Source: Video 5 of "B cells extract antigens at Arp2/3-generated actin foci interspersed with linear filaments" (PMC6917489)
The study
The authors image the actin cytoskeleton of B cells where they touch antigen-coated membranes (the immune synapse), and ask how different actin polymerization pathways relate to antigen uptake.

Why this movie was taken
It compares live actin in synapses of Ramos cells, a human B cell lymphoma line, with or without drugs against two actin nucleators. The cells express Lifeact-GFP (shown in grey), which labels F-actin, and are spread on plasma membrane sheets loaded with anti-IgM F(ab')2, a surrogate antigen. Three panels, labelled in the frames: left, DMSO (solvent control); middle, CK666 (Arp2/3 complex inhibitor); right, SMIFH2 (formin inhibitor). In the related figure, drugs were added 5 min after initial spreading. TIRF microscopy shows only the cell surface near the substrate. The printed clock runs from 0.0 to 314.3 s over 272 frames, about 1.2 s per frame on average, although the caption says sub-second resolution. It is not stated how clock zero relates to drug addition. No scale bar is visible.

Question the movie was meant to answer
How do the shape, arrangement and movement of F-actin structures at the synapse compare between control cells and cells treated with each inhibitor?

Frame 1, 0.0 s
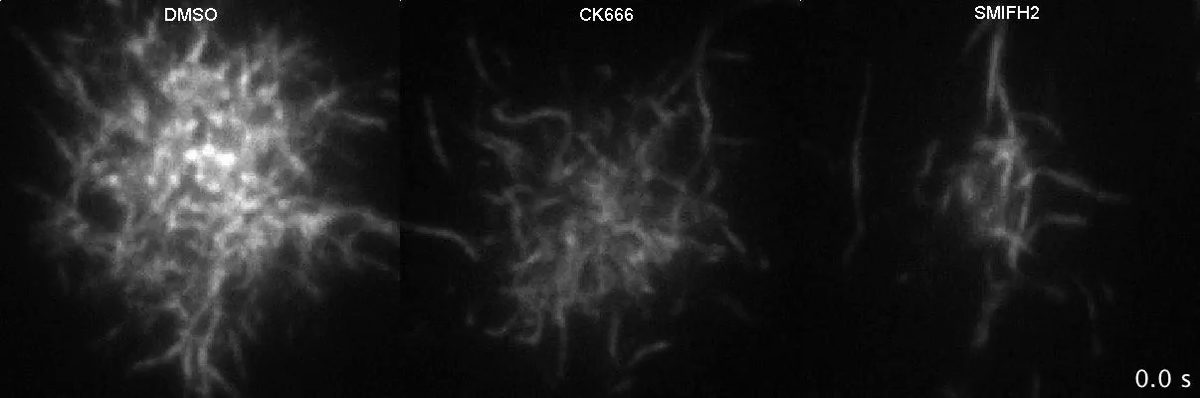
A B cell reads antigen on another membrane by spreading over it and building an immune synapse, where BCR signalling drives actin polymerization. From other work, Arp2/3 grows branches off existing filaments, making networks and foci that can push or bend membrane, while formins elongate unbranched filaments that bundle into fibres and spikes. Myosin II can pull on these fibres, and B cells use such forces to extract antigen. Inhibiting each nucleator asks what each pathway contributes to this actin.

In the control Ramos cell, both kinds of structure coexist: Lifeact marks a dense central meshwork studded with bright, compact foci, which are probably Arp2/3-dependent, and fibres radiate into the periphery. With Arp2/3 inhibited, the cell keeps long, often curved fibres that cross near the centre, but it lacks the bright foci and dense mesh, as expected if formin-type assembly persists. The SMIFH2-treated cell holds the least F-actin, a small central tangle with a few long bundles, so some fibres survive or predate formin inhibition.

Dimmer signal could also reflect lower Lifeact expression or looser contact in TIRF, and SMIFH2 can also inhibit myosins. With one cell per condition and drug timing unknown, these differences remain provisional, and turnover cannot yet be judged.

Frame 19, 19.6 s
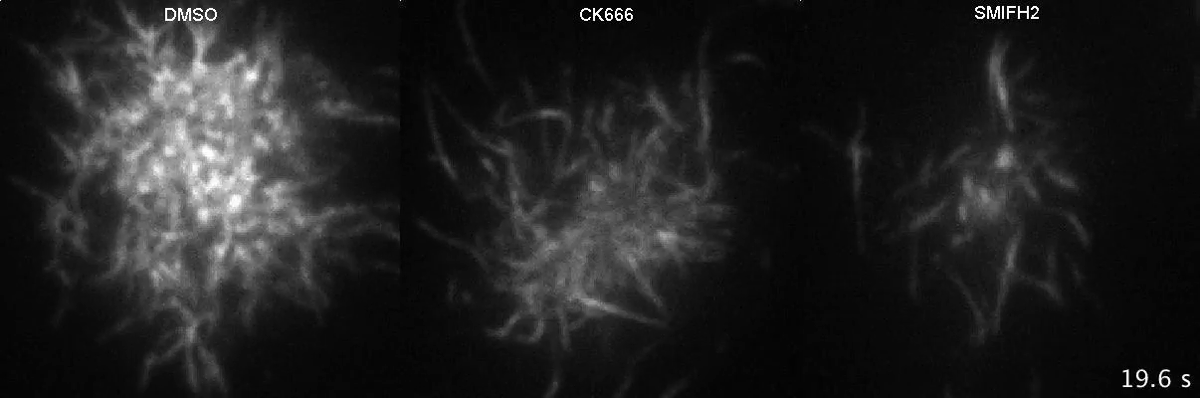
All three synapses are remodelling within seconds, so turnover can now be judged. In the control cell, the actin foci are short-lived: the central cluster present at the start weakens, another brightens below it by about 9–13 s, then breaks up, while the overall mesh and its radiating fibres persist. This fits a steady state in which local bursts of nucleation, probably Arp2/3-driven, are balanced by disassembly; brief membrane approach into the TIRF field could contribute.

The CK666-treated cell still moves and rearranges its fibres, and its central tangle becomes a more aligned, splayed array without control-like foci. Continued filament elongation, sliding and bundling, perhaps myosin-assisted, would explain this.

The SMIFH2-treated cell keeps its long spike and a detached side fibre but reorganizes between them: its central bundles give way to an arched, aster-like array by about 6 s, then to scattered short fibres and small bright spots by 19.6 s. Its central fibres are therefore not just static remnants, though new assembly cannot be separated from movement into view.

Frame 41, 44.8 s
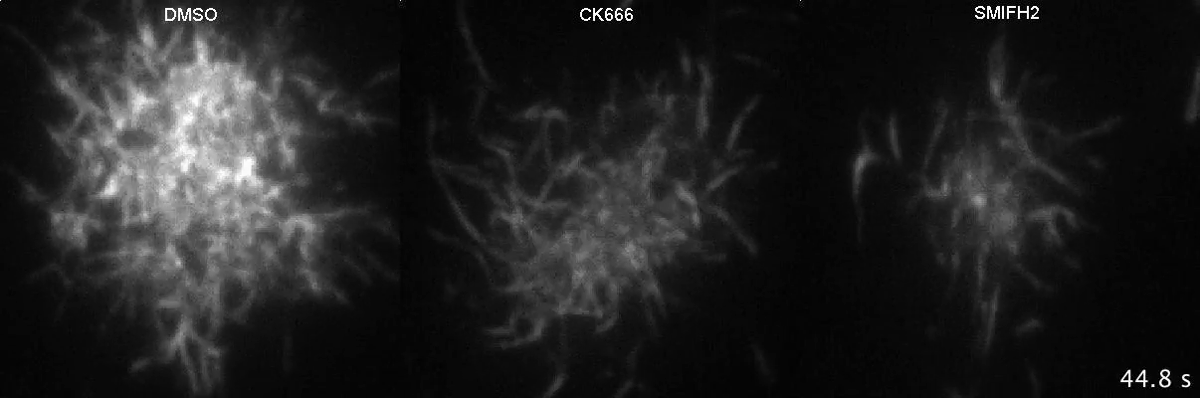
The control synapse keeps its overall F-actin architecture while the actin within it keeps turning over. Its many separate foci give way by about 27-32 s to larger irregular patches and short ribbons, then to a more even mesh with only a few bright sites and a small actin-poor gap on one flank. Neighbouring nucleation bursts probably merge and disperse as branched networks grow and disassemble, while the radiating fibres largely persist.

Without Arp2/3 activity, the cell loses the splayed alignment and a prominent edge bundle, leaving a finer central tangle, yet long peripheral fibres remain and no comparable foci form. Bundles therefore assemble and loosen without building the control-like mesh.

The SMIFH2-treated cell thickens a central bundle from about 22 s, which splits into parallel rods and fades after about 36 s, leaving a compact, spotted centre inside fibres that radiate throughout. Its long spike dims while its total Lifeact signal rises slightly, which argues against steady actin loss; incomplete formin inhibition, formin-independent assembly or closer contact could sustain these fibres.

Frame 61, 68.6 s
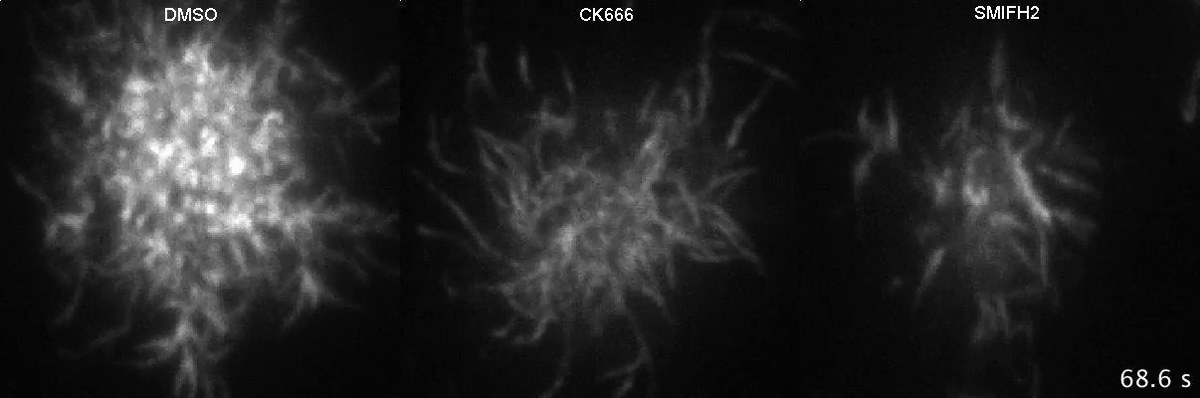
The control synapse returns to a focus-rich state by way of a larger assembly, so its smoother mesh was one phase of ongoing turnover rather than a lasting loss of foci. The actin-poor gap fills by about 53 s, an elongated central patch forms by 58-62 s, and from about 64 s it breaks into separate foci whose positions keep changing, while the peripheral fibres largely stay. Repeated local nucleation, probably by Arp2/3 at scattered membrane sites, would renew foci this way; whether they coincide with antigen cannot be seen.

The CK666-treated cell reorders its loose tangle into a rounded centre with fibres fanning outward, most clearly by 65-69 s. It also holds one compact bright node where fibres meet from about 60 s, so single nodes survive Arp2/3 inhibition even without the control's field of foci; bundling, overlap or incomplete inhibition could make it.

The SMIFH2-treated cell swaps its compact centre for converging bundles by 53 s, holds a bright patch at the edge of its centre at about 55-64 s, and keeps one thick bundle beside it from 58-60 s. The detached side fibre becomes a small branched cluster. Residual formin activity, crosslinking of existing filaments or, for the patch, continuing Arp2/3 nucleation could produce these.

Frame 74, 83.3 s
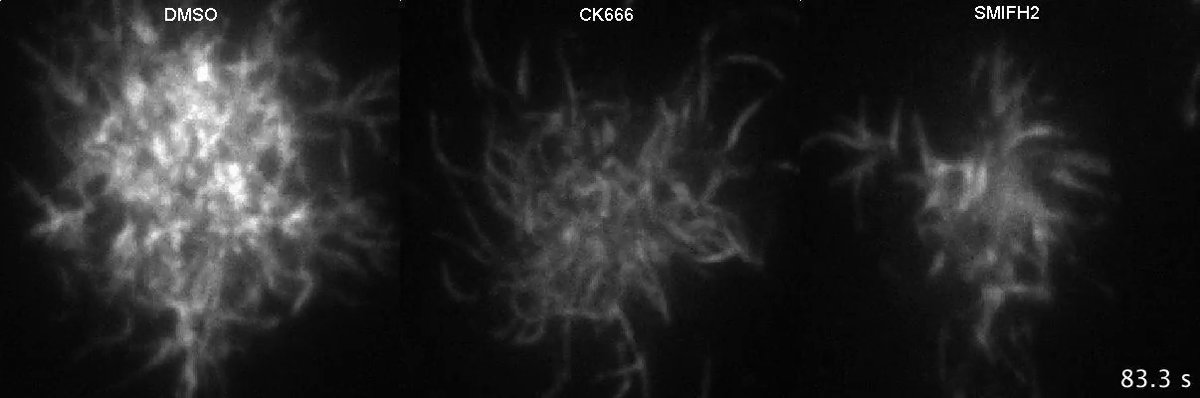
The control synapse now shows foci and fibres forming within the same meshwork. One compact actin focus holds its place from 68.6 to about 76 s, then gives way to a larger patch at or beside that site by 79-81 s, which loosens by 83 s. A straight ribbon assembles nearby at 73-76 s and then shortens and fades. Probably Arp2/3 sustains or re-fires nucleation at the focus, while the ribbon reflects elongation or bundling of filaments; filaments converging from nearby could also build the patch.

The CK666-treated cell keeps its long peripheral fibres, and its compact central node dims from about 79 s but stays traceable. Fibres on one flank gather into a pointed, brighter tip, as bundling would produce.

The SMIFH2-treated cell loses the inner part of its thick bundle by about 79-81 s, leaving a bent segment joined to other fibres. Two bright spots, one at the edge of its centre and one within it, are clearest at 73-77 s and are then replaced by short bundles, while fibres again fan from a compact hub. The detached cluster opens into a small star of fibres. The spots are compatible with continuing Arp2/3 activity, though overlapping fibres could also make them.

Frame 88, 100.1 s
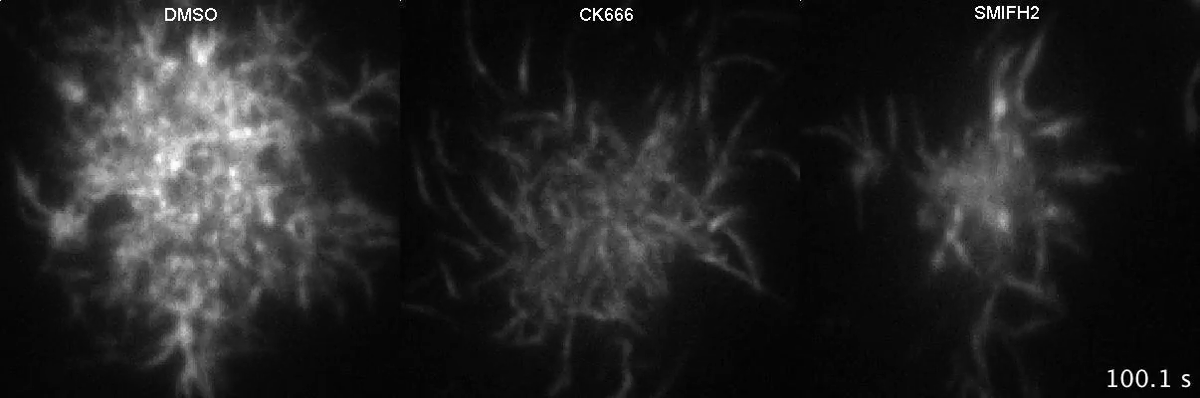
The control synapse now shows an actin focus giving way to a linear structure, which suggests foci and fibres can exchange material. The earlier patch splits into smaller foci by about 90 s while a cluster builds across the centre, compacts by 97 s and then weakens. A separate focus brightens at 90-92 s, then spreads into a straight ribbon by 97-100 s. Filaments nucleated there, probably by Arp2/3, may be elongated or bundled, though a fibre forming independently through the same site would look alike. A small actin-poor pocket opens beside the fading cluster, consistent with local disassembly.

The CK666-treated cell opens its pointed flank bundle into a frame of separate fibres that still share a tip, so the bundling is only partly undone. A central bright patch at about 88-90 s fades by 95 s, and finer radial order returns.

The SMIFH2-treated cell loses the bundle at its shoulder gradually between 86 and 98 s, while a forked spike becomes longer and brighter from about 90 s. A compact focus inside its centre brightens from about 88 s, peaks near 94 s and is still visible at 100 s; so brief and compact a spot resembles a control focus and is compatible with continuing Arp2/3 nucleation. Residual formin activity, another elongation factor or sliding of existing filaments could extend the spike.

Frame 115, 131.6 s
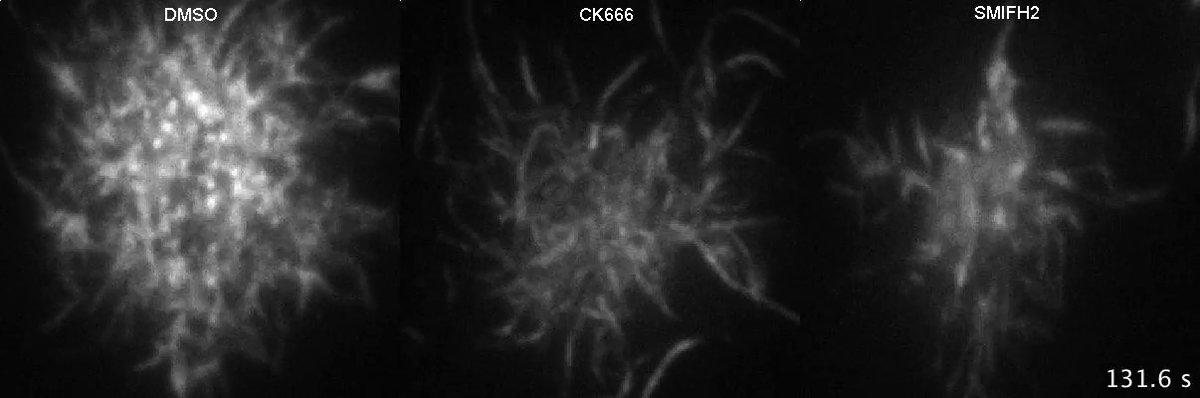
The control synapse organizes its actin around an actin-poor pocket. The pocket widens from about 102 s, a focus brightens inside it by 106-108 s and weakens after 111 s, and by 114-115 s actin arches around it as a curved band that then breaks up. A ridge along the rim shortens to a rod by about 121-125 s and to a spot by 129 s, while a forked patch brightens farther out and many small foci return by 132 s. Local disassembly with renewed nucleation around the pocket would explain this, though membrane lifting could also darken it.

The CK666-treated cell rebuilds its flank bundle into a longer fibre by 106-111 s and gains a thick, separate peripheral bundle by 121 s, which persists. Bundles can thus outlast control foci without normal Arp2/3 activity; the new one may have assembled there or moved into contact.

The SMIFH2-treated cell merges its forked spike into a tapered bundle by 111-115 s, while its bright central spots give way to a smoother patch and then streaks. A thin outer fibre also extends from about 111 s. Crosslinking or sliding of remaining filaments, or residual elongation, would fit.

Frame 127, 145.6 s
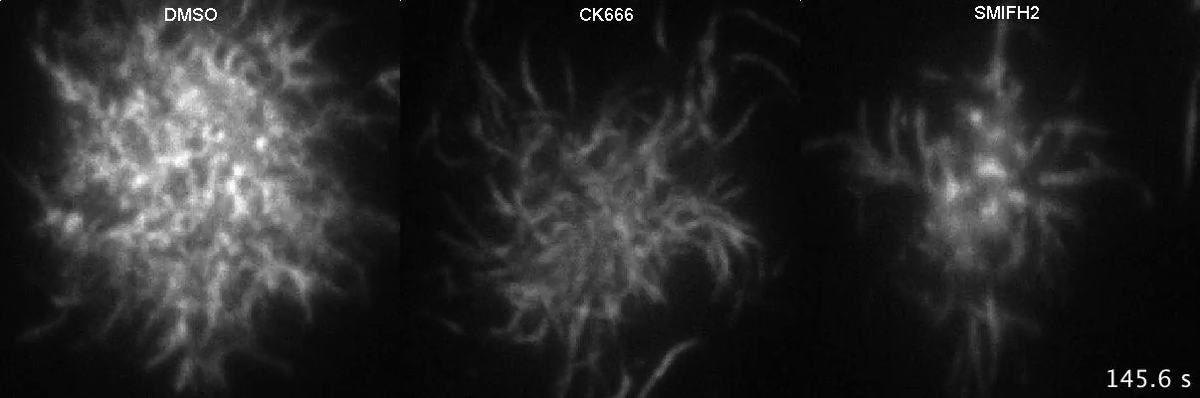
The control synapse passes from separate actin foci to a more net-like mesh, with local lifetimes now easier to follow. A paired focus in the upper centre fades by about 136-139 s, while another holds its place until about 139 s and is lost by 143 s. Actin ridges then enclose small actin-poor pockets, with a few new foci by 146 s. Disassembly at old sites and probably Arp2/3-driven growth around them would produce this, though membrane lifting could also darken the pockets.

The CK666-treated cell splits its long flank fibre into several curved fibres that bend together by 141-146 s, while its thick peripheral bundle persists. Sliding, bending or myosin pulling could rearrange these fibres without rebuilding foci.

The SMIFH2-treated cell goes the other way: its smooth centre and long streak give way to several bright spots from about 139 s, as its tapered bundle thins. Continuing Arp2/3 nucleation could build these spots while formin-dependent elongation is reduced, but overlapping fibres remain possible.

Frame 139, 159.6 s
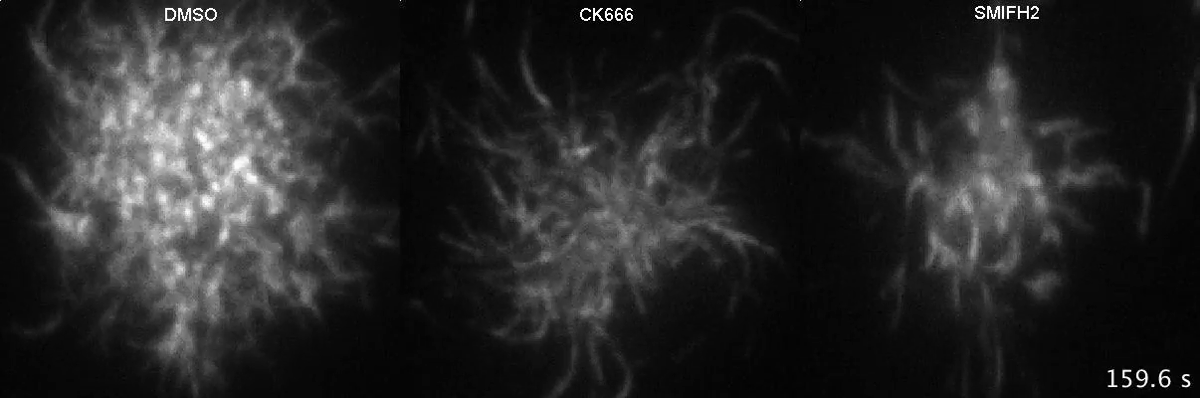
The control synapse turns its net-like mesh back into foci and short ridges, with actin lost and gained side by side. A curved ridge thickens around an actin-poor pocket from about 148 s, while several foci appear above it by 150-153 s. A narrow actin-poor slit opens between neighbouring ridges, is clearest at 153-157 s, then partly fills as the curved ridge breaks into shorter pieces. Local disassembly beside probably Arp2/3-driven growth would do this, though contraction could also pull the mesh apart.

The CK666-treated cell loses its thick peripheral bundle between about 153 and 157 s, so even this longer-lived structure turns over or leaves contact. Its curved flank fibres straighten and converge outward. Two compact bright spots appear, one at the root of a group of outgoing fibres from about 149 s and one where other fibres meet by 154-160 s. Both sit on converging fibres, so bundling or overlap is likelier than a control-like focus, though residual Arp2/3 activity is not excluded.

The SMIFH2-treated cell keeps its central spots until about 157 s while loops form beside them from about 150 s, then prong-like fibres along one edge, as its spike base broadens. A separate rounded patch appears outside the centre from about 153 s. Filaments may be rearranged into bundles and loops, but fresh residual assembly is also possible.

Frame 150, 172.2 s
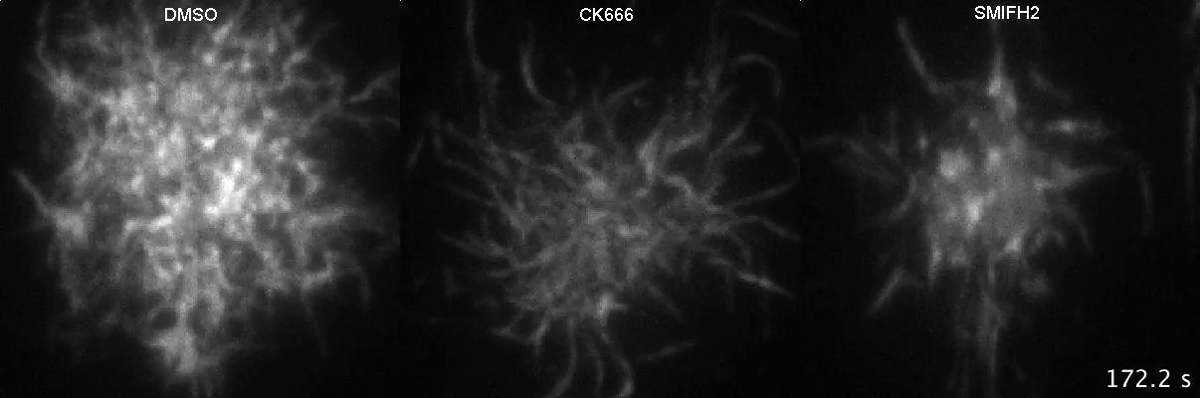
The control synapse concentrates actin into one large assembly while its surrounding mesh opens. Scattered foci beside the centre give way to a bright, branched patch by about 167-170 s, which begins to loosen by 172 s. A separate elongated focus peaks at 166-167 s and fades, and a ribbon appears near the patch by 170-172 s. Clustered nucleation, probably by Arp2/3, could build the patch while older foci disassemble; contraction gathering existing filaments is an alternative.

The CK666-treated cell loses one of its two compact spots as the fibres there rearrange, but the node at the root of its outgoing fibres stays bright throughout, already for more than 20 s. Such a node, with fibres still leaving it, fits a bundling or anchoring point better than the briefer control foci. Its converging flank fibres spread apart, and the centre passes from fine radial order to coarser, crossing fibres.

The SMIFH2-treated cell regroups its prongs into fewer short bundles by 165-167 s as its centre becomes smoother, then regains bright spots by 169-172 s, while the rounded patch outside it dims. A long peripheral fibre becomes prominent and the fibres opposite the spike grow denser, so spot and fibre formation continue together, through residual elongation, sliding or closer contact.

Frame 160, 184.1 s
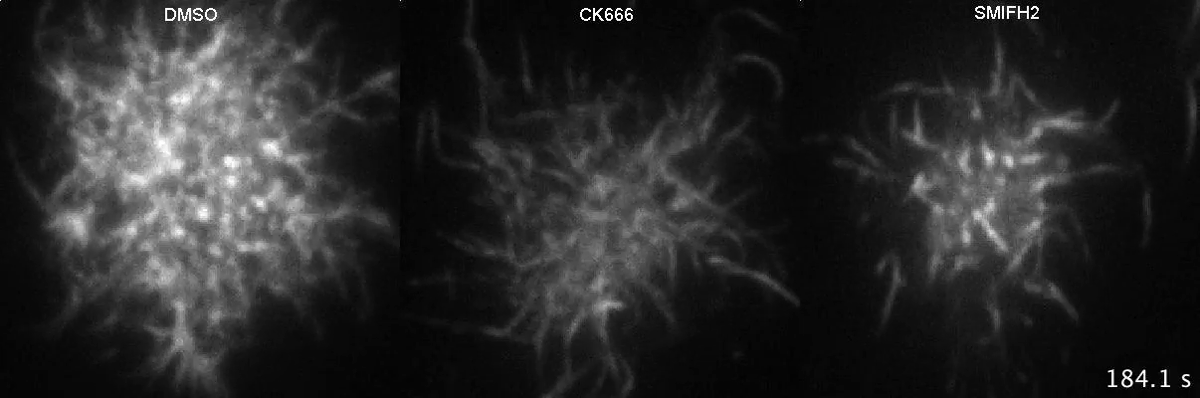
The control synapse breaks its large actin assembly into compact foci rather than simply dispersing it. The branched patch narrows from about 174 s and resolves into a closely spaced pair by 178-181 s, which is still distinct at 184 s. A neighbouring focus lasts until about 178 s and is gone by 181 s, while many small foci appear around the pair and a ridge thickens beside a new actin-poor pocket. Loss of actin between persisting nucleation sites, probably with new Arp2/3 activity nearby, would explain this; contraction could also condense the patch.

The CK666-treated cell regains finer central order while one flank fibre becomes longer and brighter by 184 s, compatible with elongation or bundling. Its node at the root of the outgoing fibres persists.

The SMIFH2-treated cell appears to change most abruptly: within about a second, near 178-179 s, its hazy centre resolves into short rods and spots, the peripheral fibres sharpen together and the diffuse fibres opposite the spike fade. A single step across the whole synapse more likely reflects altered contact or focus than assembly, so these spots are weak evidence for new nucleation. After the step, one central rod lengthens until 184 s, as elongation or end-to-end alignment would produce.

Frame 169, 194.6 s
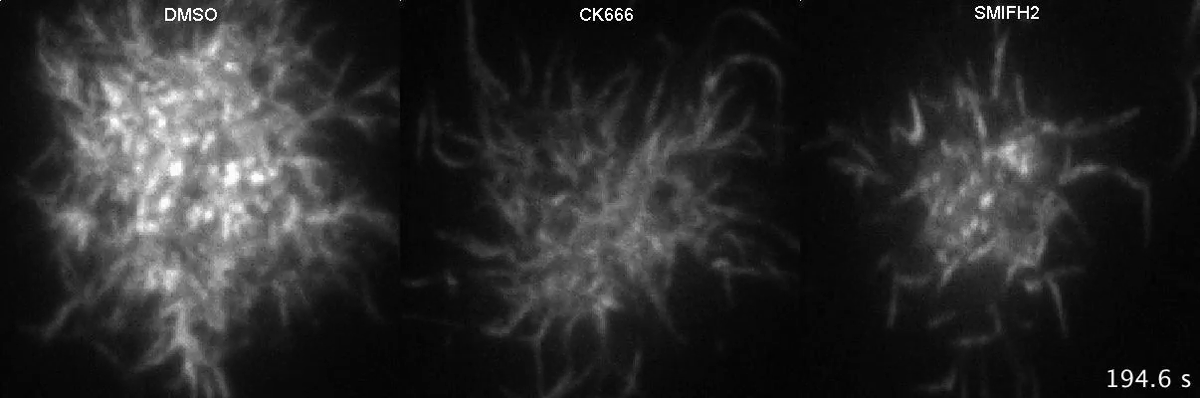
The control synapse first disperses most of its actin foci, then rebuilds them, and some nucleation sites seem to outlast the visible foci. By about 188-190 s the mesh is more even, but one of two neighbouring foci right of centre stays bright; its partner dims, and the site brightens again from 192 s. Left of it, a focus fades by 188 s and another appears at almost the same place from 191 s, strengthening by 195 s. Retained or re-recruited Arp2/3 activators could re-fire such a site, though chance nucleation nearby would look similar.

The CK666-treated cell breaks its long flank fibre into shorter pieces from about 188 s, so its gain in length was temporary. By 195 s its central fibres curve around actin-poor pockets, showing that pockets can form without a field of foci, and its root node remains.

The SMIFH2-treated cell lengthens its central rod to about 188 s, then breaks it into spots by 191-193 s, as severing or filament loss would do. A shoulder patch brightens from about 188 s, compatible with continuing Arp2/3 activity. One peripheral fibre joins a separate outer segment by 186-188 s, through elongation or end-to-end alignment.

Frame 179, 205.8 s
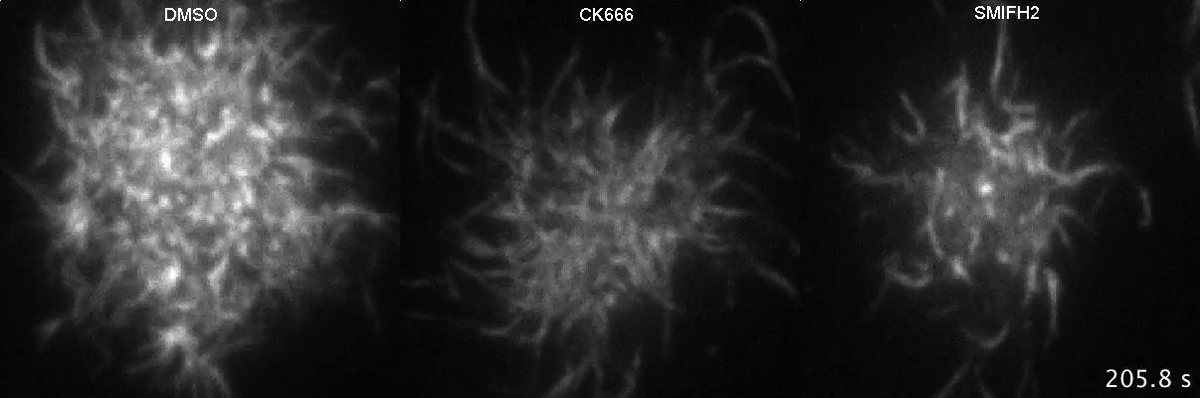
The control synapse turns some actin foci over while others stay in place and seed neighbouring structures. The focus right of centre spreads into a patch with a linear arm by 198 s, opens into an arch by 202-204 s and is lost by 206 s. The focus left of it dims and shifts slightly but lasts throughout. A small elongated focus above them extends into a diagonal ribbon from about 202 s, again fitting elongation or bundling from a probable Arp2/3 site, though fibres arriving there remain possible.

The CK666-treated cell keeps a pocket among curved fibres throughout, while nearby fibres become finer and more aligned from about 204 s, as sliding would produce. Its root node fades by about 202 s after roughly 50 s, and another compact spot brightens near the flank from about 200 s, so its few bright nodes can be durable yet still turn over.

The SMIFH2-treated cell replaces its shoulder patch with short curved bundles by 202-206 s, while one central focus brightens and holds as other spots fade. A peripheral fibre swings to a steeper angle by 198-200 s, then disappears, so movement and loss of contact, besides turnover, probably reshape its edge.

